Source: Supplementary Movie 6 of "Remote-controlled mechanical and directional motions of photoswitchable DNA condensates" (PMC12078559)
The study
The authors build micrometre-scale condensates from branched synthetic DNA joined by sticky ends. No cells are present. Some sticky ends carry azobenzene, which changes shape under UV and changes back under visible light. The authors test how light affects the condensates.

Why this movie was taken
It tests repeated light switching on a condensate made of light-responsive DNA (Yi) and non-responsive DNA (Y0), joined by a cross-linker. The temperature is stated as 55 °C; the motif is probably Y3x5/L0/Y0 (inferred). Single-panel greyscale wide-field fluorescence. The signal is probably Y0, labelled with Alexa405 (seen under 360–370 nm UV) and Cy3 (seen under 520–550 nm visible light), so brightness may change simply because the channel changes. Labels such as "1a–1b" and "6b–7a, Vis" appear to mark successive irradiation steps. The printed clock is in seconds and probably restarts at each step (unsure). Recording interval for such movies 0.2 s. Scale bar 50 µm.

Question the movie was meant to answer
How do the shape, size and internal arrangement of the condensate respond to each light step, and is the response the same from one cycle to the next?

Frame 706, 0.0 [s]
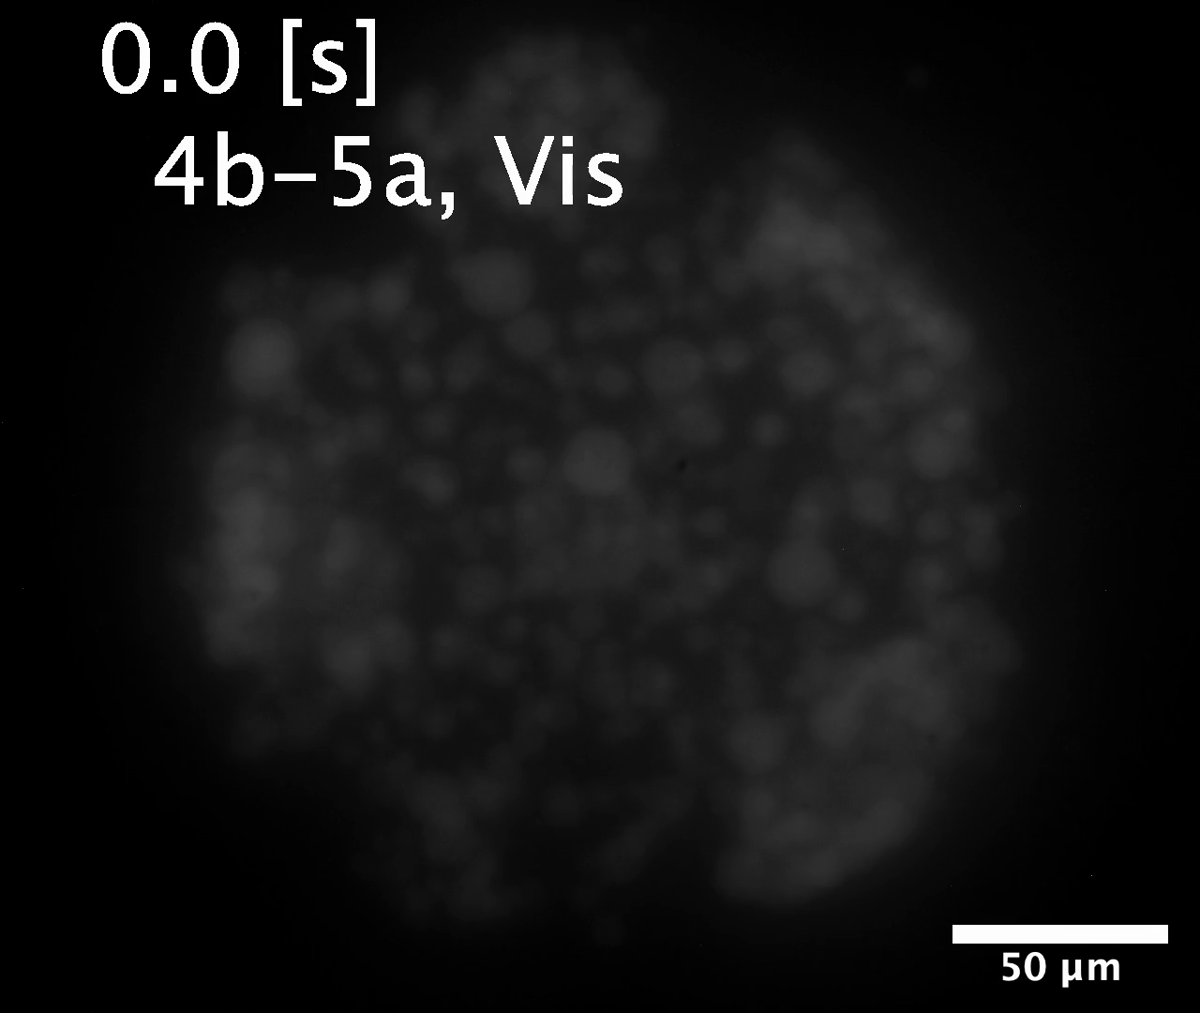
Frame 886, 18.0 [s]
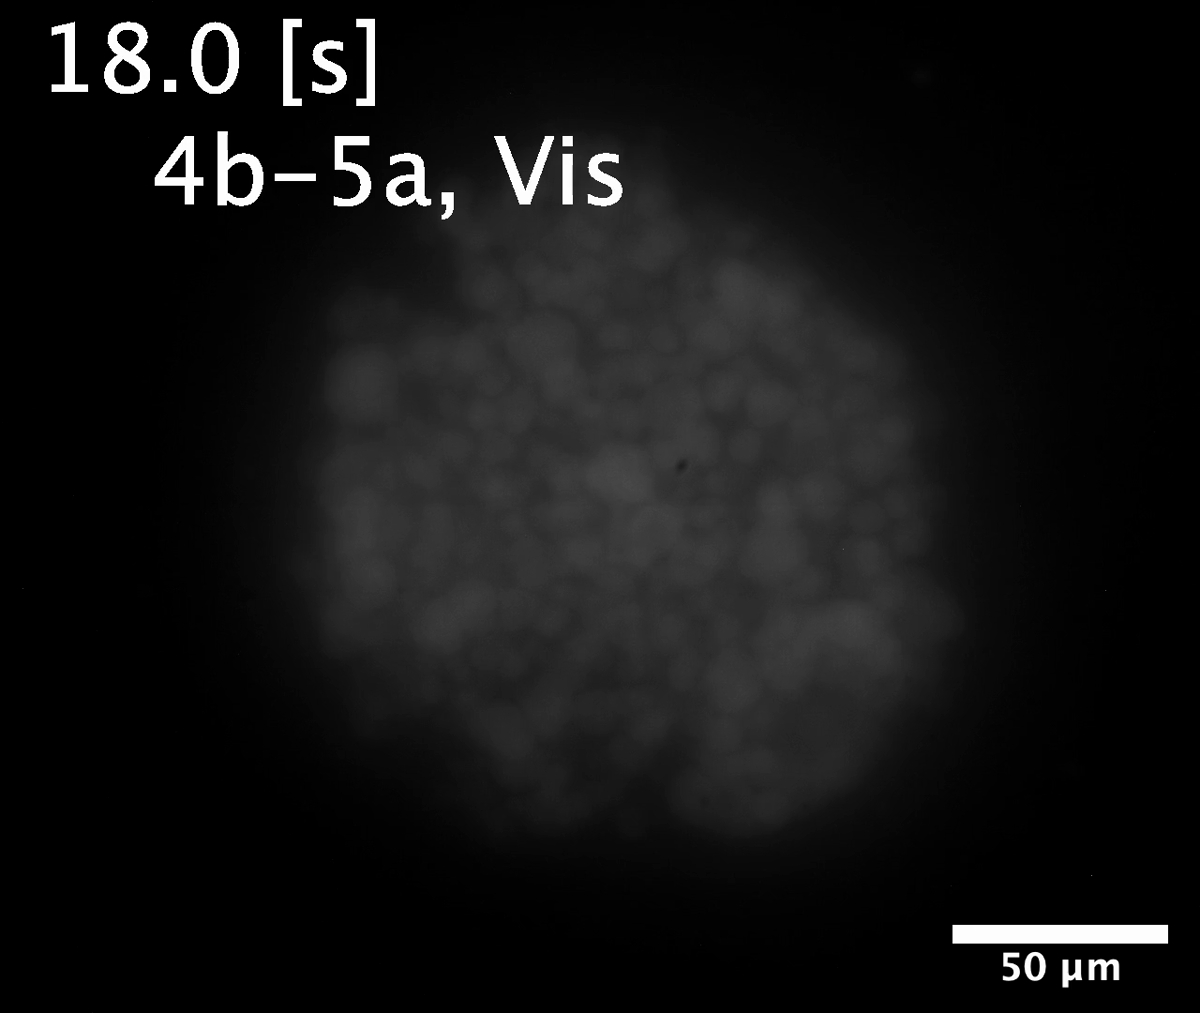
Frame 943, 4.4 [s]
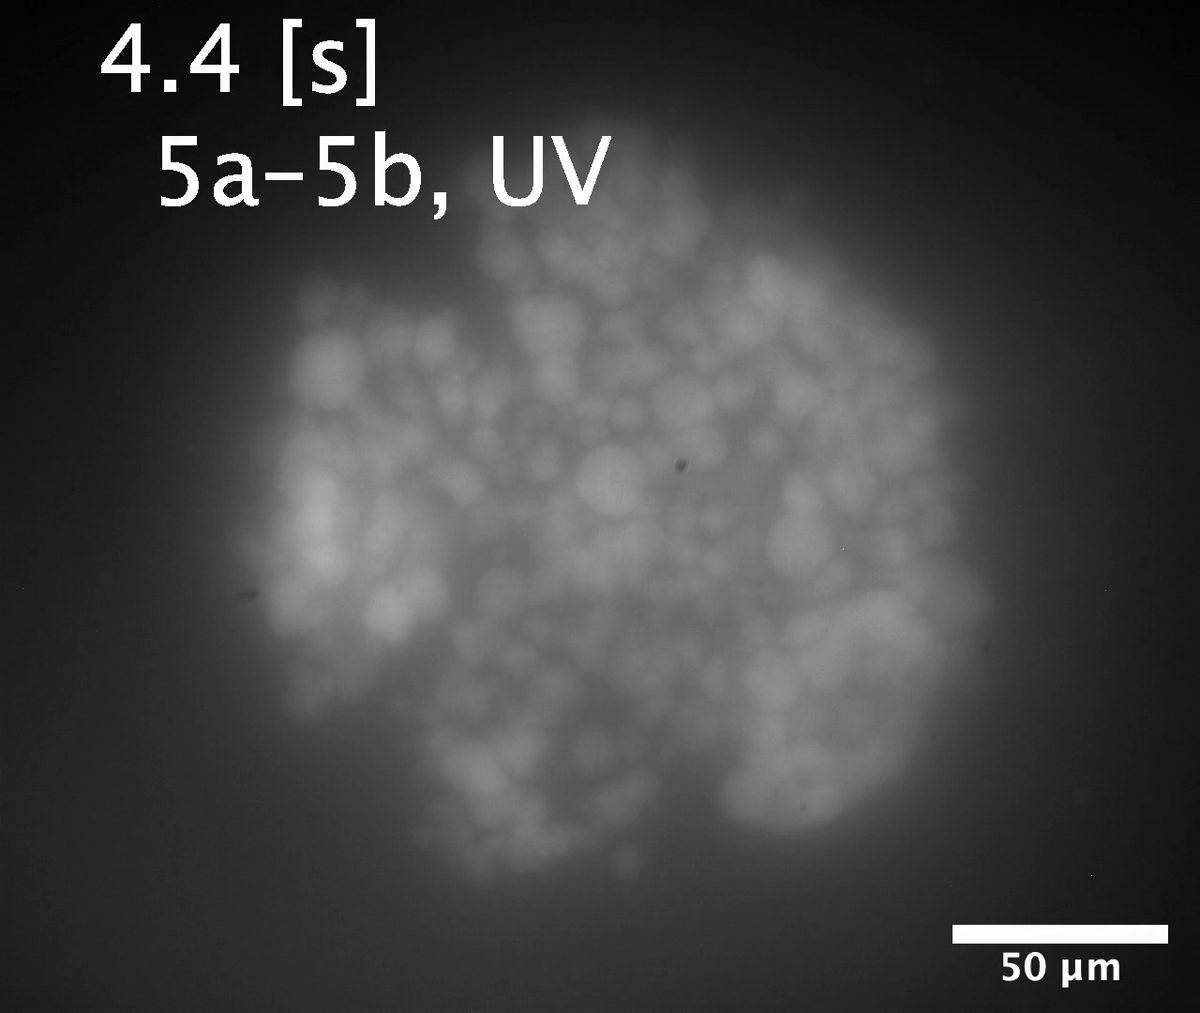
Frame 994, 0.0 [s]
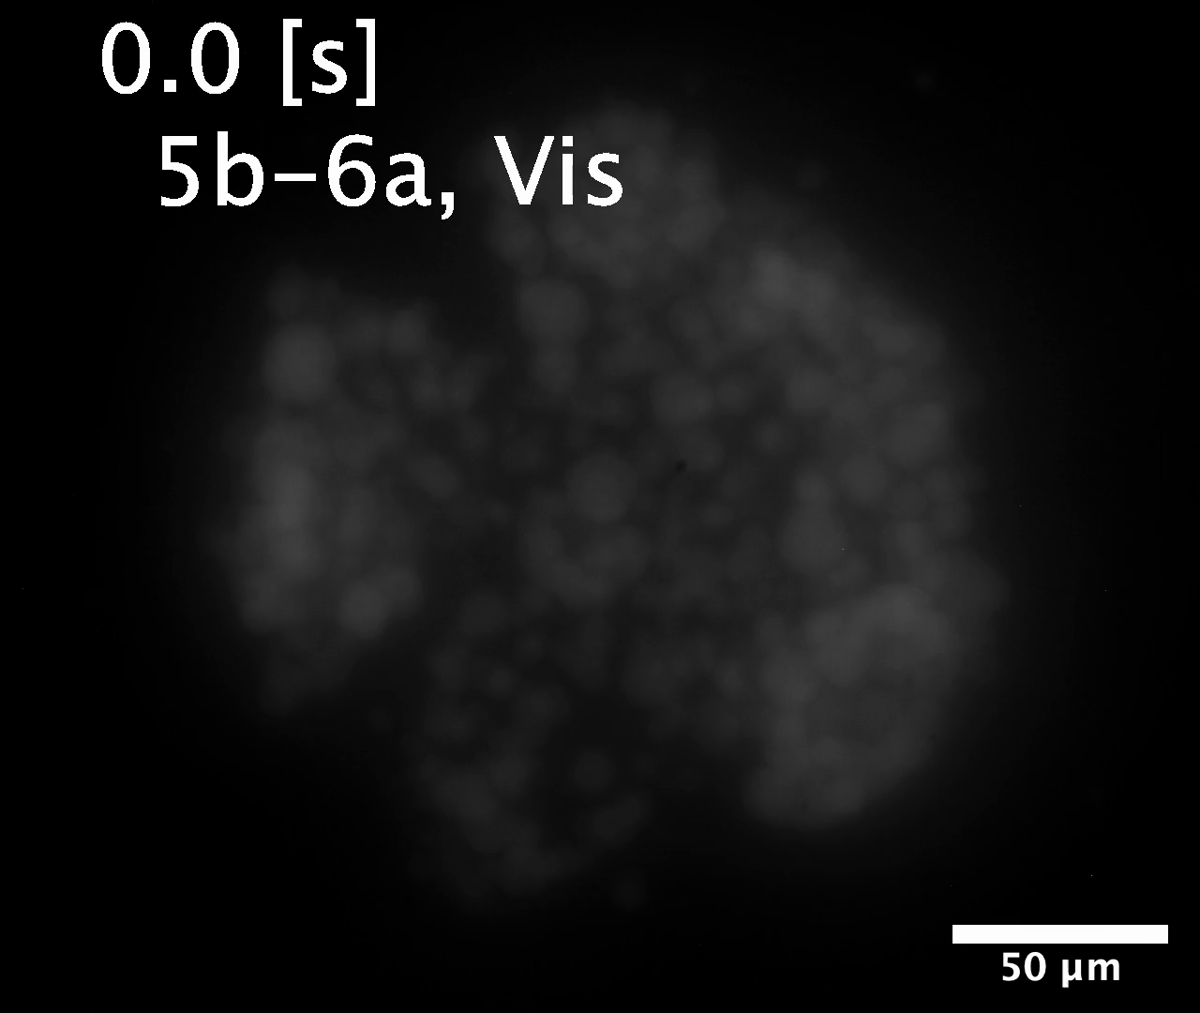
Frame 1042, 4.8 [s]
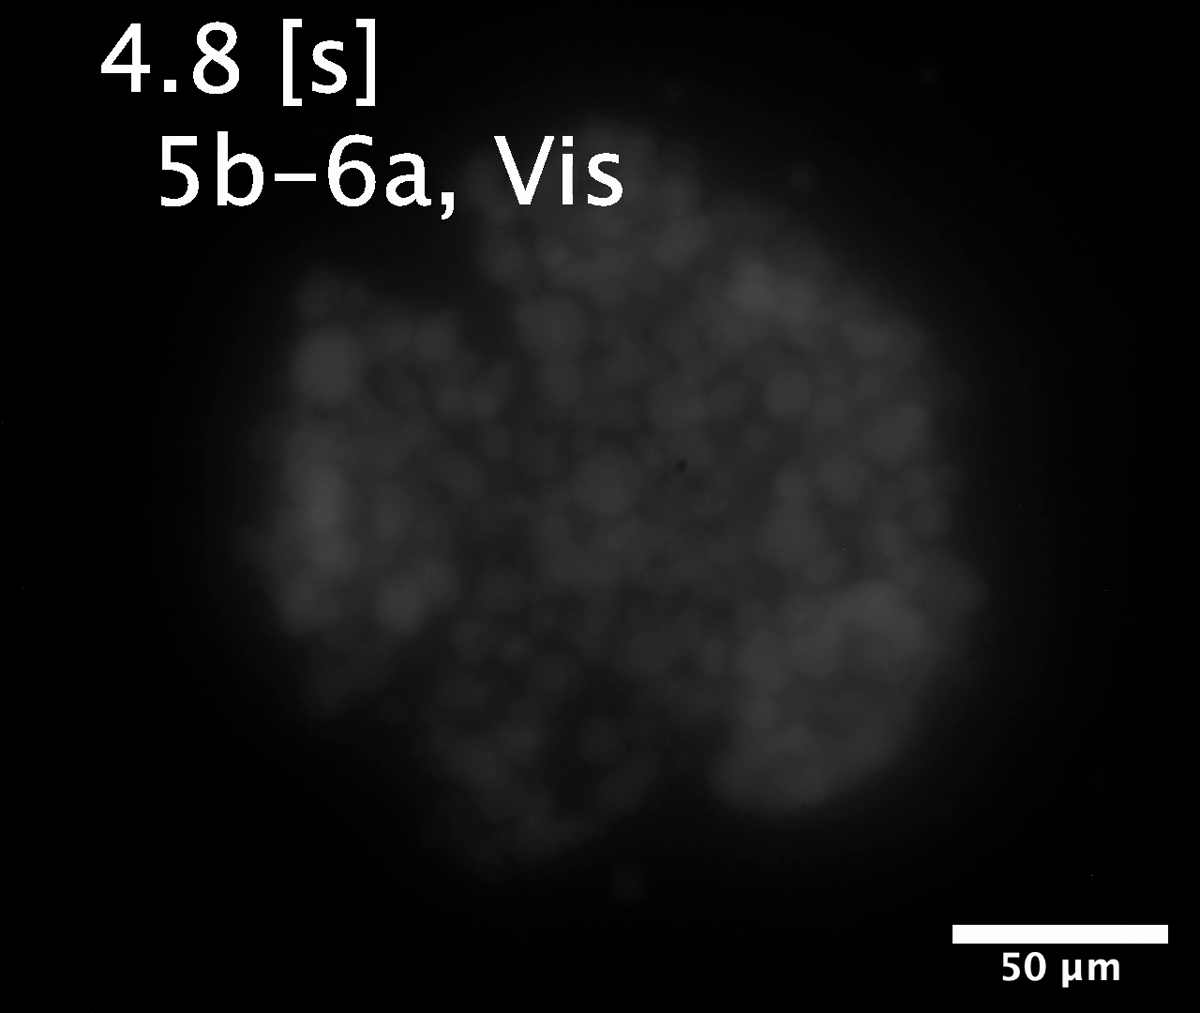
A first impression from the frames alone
UV-resistant rafts of touching domains become more prominent with cycling as UV swelling fades. Seen: in cycles 2 and 3 most domains separate under UV and dark gaps open throughout. By cycle 4 dense rafts stay compact while gaps open only between them. In cycle 5 most of the body moves as a few lobes, and in cycle 6 nothing opens. Swelling falls from about 1.3-fold (cycles 2 to 4) to about 1.2-fold and then none, although UV steps 4 to 6 are longer than steps 1 to 3. Inference: each compaction may press Y0-rich domains together, so that light-insensitive Y0-Y0 contacts form and eventually link up as a UV-proof backbone. That would explain the fatigue without failed azobenzene switching, a cause the notes list only as 'network damage'.

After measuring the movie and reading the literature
Light-driven DNA droplet stops swelling from rim inward
In the one droplet filmed through six light cycles, the edge stopped swelling before the core until nothing swelled, more likely because the light-sensitive DNA leaks away than because the insensitive grains stick together, although the cause was not tested directly.

No test here can settle the cause. Only one condensate was cycled, the light-sensitive DNA (Y3x5) is invisible in the movie, and there is no 3D, dose or confinement control.

The droplet is a blend: light-insensitive Y0 grains in Y3x5. UV loosens Y3x5 and the grains drift apart; visible light draws them back.

What is seen. The reader's fading swelling is real: width rises 1.21-, 1.25-, 1.31-, 1.18- and 1.00-fold in UV steps 2 to 6. The measured area that barely expands is 3, 5, 9, 43 and 97%. The first three values are close to the method's own 4-6% error, but the later rise is not; artificial uniform swelling was recovered out to the edge.

The loss of swelling has a place. In step 5 the outer part expanded less than the inner in 10 of 10 sectors, and in 9 of 10 it was inert, while the inner part was inert in none. In step 4 the order held in 8 of 10, and in steps 2 and 3 in only 7 and 8 of 12. So rim-first failure is firm for cycles 4 and 5 only. The lower-right raft already appears as a rim band in cycles 1 and 2.

Cycle 6 is not silent. UV gave no swelling, but the core's contraction stopped during UV and resumed at its previous rate afterwards: -0.012, about 0, -0.012 per second. The core still senses light.

What is inferred. The reader's gluing idea is not supported: before step 5, tight packing did not predict freezing, and before step 4 a weak link (rho 0.30) fell to 0.10 at equal radius. Grain spacing hardly changes, and closer pairs are not the ones that stay together. But contact cannot be seen in projection, so gluing is not refuted.

Loss of Y3x5 to the bath fits better. The authors propose it, and their final two-colour image shows Y0-only lobes, specks of Y3x5 outside, and some left at the centre, the same geometry as the strain maps. Two results count against loss alone: a core that responds but does not swell, and core rates that fall from cycle 2. Incomplete switching, also proposed by the authors, probably contributes.

Fatigue and the proposed leak are in the source paper; the order of failure and the halted contraction were not stated in what I read. None of the three other movies opened repeats the cycling.

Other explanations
1. Reader's account, compaction-made Y0-Y0 contacts linking into a UV-proof backbone. For: frozen zones tend to persist (J<1.2 stays low 35, 81, 86% vs 4, 8, 41% elsewhere; this also follows from loss); lobes move as units; unstretched pairs rise; before U4, later-frozen zones were more packed (net 0.83 vs 1.06, rho 0.30). Against: that link falls to rho 0.10 at equal radius; before U5 packing does not predict freezing (rho -0.04; -0.12 in ring; 1.00 vs 0.97); spacing stays 8.5-8.9 um, and pair distance hardly predicts stretch (rho 0.00-0.12). Contact itself cannot be seen in projection, so it is not refuted. Main cause: 0.12.
2. Incomplete azobenzene switching (authors' second cause). For: core rate falls from cycle 2; UV step 6 halts contraction but gives no swelling. Against as sole cause: it does not predict rim first under a field that swelled the rim in cycles 2-3. Main cause: 0.20.
3. UV power or focus change. UV background at starts of U2-U6 was 34, 35, 34, 31, 32; fluorescence top 196 to 132, compatible with bleaching but not a power measurement. Does not predict rim first. 0.05.
4. Rim tracking artefact: 0.03; synthetic control recovered the rim.
5. Y0-rich skin from cycle 1 seeding the lower-right raft: fits the early bands; not enough for the spread over the body; not tested separately.

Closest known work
PMC12078559 (source, opened): nearest. Same condensate, reports the fatigue and gives Y3x5 escape as a cause. Left as new: the measured rim-before-core order in cycles 4-5 and the stop of contraction without swelling in UV step 6, in one condensate.
PMC10907372 (opened, passages): DNA nanostar condensates dissolved and regrown over six chemical cycles, regrowth changing in cycles 5-6; no light, no passive grains, no spatial map in the passages read.
PMC12373509 (opened, passages): sharp linearly moving front in DNA condensates on adding an invader strand; about uptake, not cycling loss.
Hits not opened: PMC12887606, PMC11289419. Searches are not exhaustive.

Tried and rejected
First footprint script gave no output, redone. Dark-gap fraction is dominated by channel and intensity gradient, not used. Cycle 1 strain dropped for poor tracking. Backtracking frozen material to frame 43 scatters; qualitative only. Pair counts have a floor near 20%. Statement in my first version that nothing responds in cycle 6 withdrawn after checks. Final merged figure read by eye, not quantified.

